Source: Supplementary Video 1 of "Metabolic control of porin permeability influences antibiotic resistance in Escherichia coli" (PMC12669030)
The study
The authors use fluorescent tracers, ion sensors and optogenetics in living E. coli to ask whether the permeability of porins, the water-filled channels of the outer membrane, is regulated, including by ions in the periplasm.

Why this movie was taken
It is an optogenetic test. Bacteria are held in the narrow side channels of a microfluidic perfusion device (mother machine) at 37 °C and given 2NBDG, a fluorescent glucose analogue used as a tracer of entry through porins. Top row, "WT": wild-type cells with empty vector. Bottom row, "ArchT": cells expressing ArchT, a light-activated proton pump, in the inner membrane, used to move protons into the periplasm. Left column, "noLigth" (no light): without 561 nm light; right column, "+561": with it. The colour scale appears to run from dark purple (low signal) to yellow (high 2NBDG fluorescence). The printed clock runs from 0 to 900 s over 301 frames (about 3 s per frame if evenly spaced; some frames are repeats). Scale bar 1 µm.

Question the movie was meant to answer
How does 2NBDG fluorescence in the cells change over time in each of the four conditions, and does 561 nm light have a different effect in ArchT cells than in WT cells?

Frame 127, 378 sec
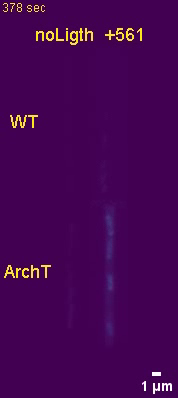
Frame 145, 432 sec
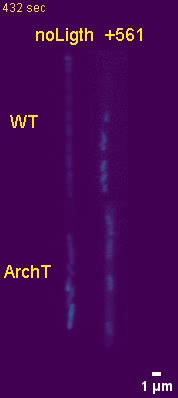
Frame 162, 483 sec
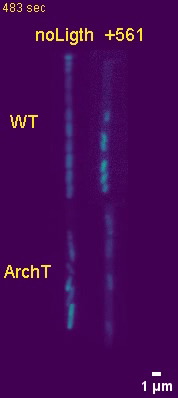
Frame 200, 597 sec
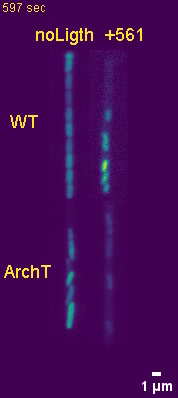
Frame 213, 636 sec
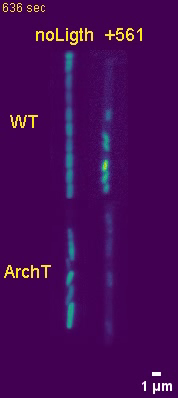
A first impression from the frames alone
Illuminated ArchT cells fill first, then stop: biphasic uptake rather than uniformly slow uptake. Seen: illuminated ArchT cells gain 2NBDG from about 303 s, ahead of every other group. They level off at about 400-430 s and stay dim to 900 s, while the other three groups go on filling. Established: ArchT moves protons out of the cytoplasm and can raise both cytoplasmic pH and membrane potential. Simple closure of porins before tracer arrives predicts slow entry from the start, not an early rise and a stop. Inference: porins may close only after a delay or once entry has begun. Alternatively, the rise may be only rapid equilibration of the periplasm while import is blocked. Tracer arrival times may also differ between separate recordings, so the early lead alone is weak evidence.

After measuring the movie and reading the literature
Early fill-and-stop matches dye arriving outside
In one channel, all four lit pump-carrying bacteria brightened and levelled off together with the dye in the cell-free fluid beside them, so their early fill and stop gives no evidence that pores closed late.

The tests that would decide the cause could not be run: there is no second lit ArchT channel, no raw stack with a known black level, no import mutant and no tracer location. What follows concerns four cells in one channel.

The first reader saw illuminated ArchT cells take up 2NBDG before the other groups and then stop, and suggested that porins close after a delay. The shape is real. All four cells reach 90 % of plateau at about 400 s and stay flat at 20-30 display codes, against 79-125 for dark ArchT cells.

The medium has the same shape. Cell-free stretches of that channel reach 10, 50 and 90 % at 312, 345 and 399 s; the cells do so at 300-303, 342-345 and 396-402 s. Around the supposed stop the cell-to-channel ratio changes by about 4 % or less in four of four cells, whatever black level is assumed. In lit wild-type cells the same ratio rises in four of four, so the measure can see accumulation. The channel glow is not mainly blur from cells, and it persists to 900 s.

The early lead is thus a difference in arrival: tracer reached the lit wild-type channel about 105 s later. The stop is when the medium reached full level.

Some results weaken this. In the first minute the ratio falls or rises depending on the assumed black level. The lag could be as long as 25 s, and one of four lit wild-type cells overlaps that range fully. Cells appear 9-12 s before the dimmer lane, probably because of clipping. Porin closure after equilibrium would leave no trace here. The paper's population curve levels off later, at about 300 s after tracer, so my account covers this channel only.

The paper plots the low plateau in Fig. 1j on a common tracer clock, without the large early lead, and infers lower porin permeability. Fig. 1i shows the channel glow, but I found no comparison with it.

One reading stays open: tracer may still cross the outer membrane but no longer be imported and retained. The paper's ptsH mutant halves the signal, so import matters to the readout. The twofold cell excess could equally be surface binding or optics. I give this 0.12. Many channels, each normalised to its own cell-free tracer, with an unimported tracer and ptsH cells, would decide.

Verdict: the shape is seen; biphasic uptake is not supported, because it is best explained by unaligned tracer wash-in; the cause of the low plateau is untested here, and the plateau itself is published.

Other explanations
1. Porins open first and close at about 400-430 s (first reader). For: rise and plateau are real. Against: no ratio change then in 4 of 4 cells. A closure after equilibrium, in cells that do not accumulate, would be invisible, so the movie cannot exclude it; it simply gives no evidence for it. About 0.06.
2. Early entry followed by partial loss. For: with zero offset the ratio falls early in 4 of 4 cells. Against: the fall vanishes or reverses with an offset of 2-5 codes. About 0.04.
3. Steady influx balanced by photobleaching. For: both 561 nm panels settle faster than the dark ones. Against: needs a relaxation time within 25 s, yet lit WT cells w1 and w4 relax in 40-60 s; bleaching was not measured directly. About 0.03.
4. Lane light is spread from cells. Against: steep side fall-off, flat axial signal. About 0.03.
5. External tracer ends at about 430 s. Against: lane persists to 900 s. About 0.01.
Separate question, untested: whether the low plateau reflects porins, lost import or damaged cells.

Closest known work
PMC12669030 (opened): same experiment; the low plateau is in Fig. 1j and is read as reduced porin permeability. Differs: no comparison with tracer in the empty part of the channel found.
PMC9173744 (opened): single E. coli in microfluidics with fluorescent antibiotic probes; rise to steady-state saturation ascribed to efflux, transformation or target saturation, and some dips modelled with an inhibitory term. Same: rise-to-plateau single-cell kinetics. Differs: antibiotics, no ArchT or light.
PMC9401136 (not opened, abstract): in myeloma cells 2NBDG import did not need a known glucose transporter.
Left as new: only the cell-free reference measurement in one channel, a caution about this movie and not a biological finding.

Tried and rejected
Aligning panels by cell onset: circular, replaced by the cell-free lane. My first lag estimate (10 s or less, offset fixed at 2.5 from regression on the same data) was too tight; with free offset and lane shift it is up to 25 s. Simple cross-correlation put cells 1-3 frames ahead of the lane, which uptake cannot do; taken as clipping of the dim lane. Dark panels have no usable lane, so their lag could not be fitted. The open-end band at rows 198-205 is contaminated by the neighbouring WT panel; only its off-axis onset was used. Brightness between columns not used (different filters, unknown display scaling). Tracer location inside cells not resolved.

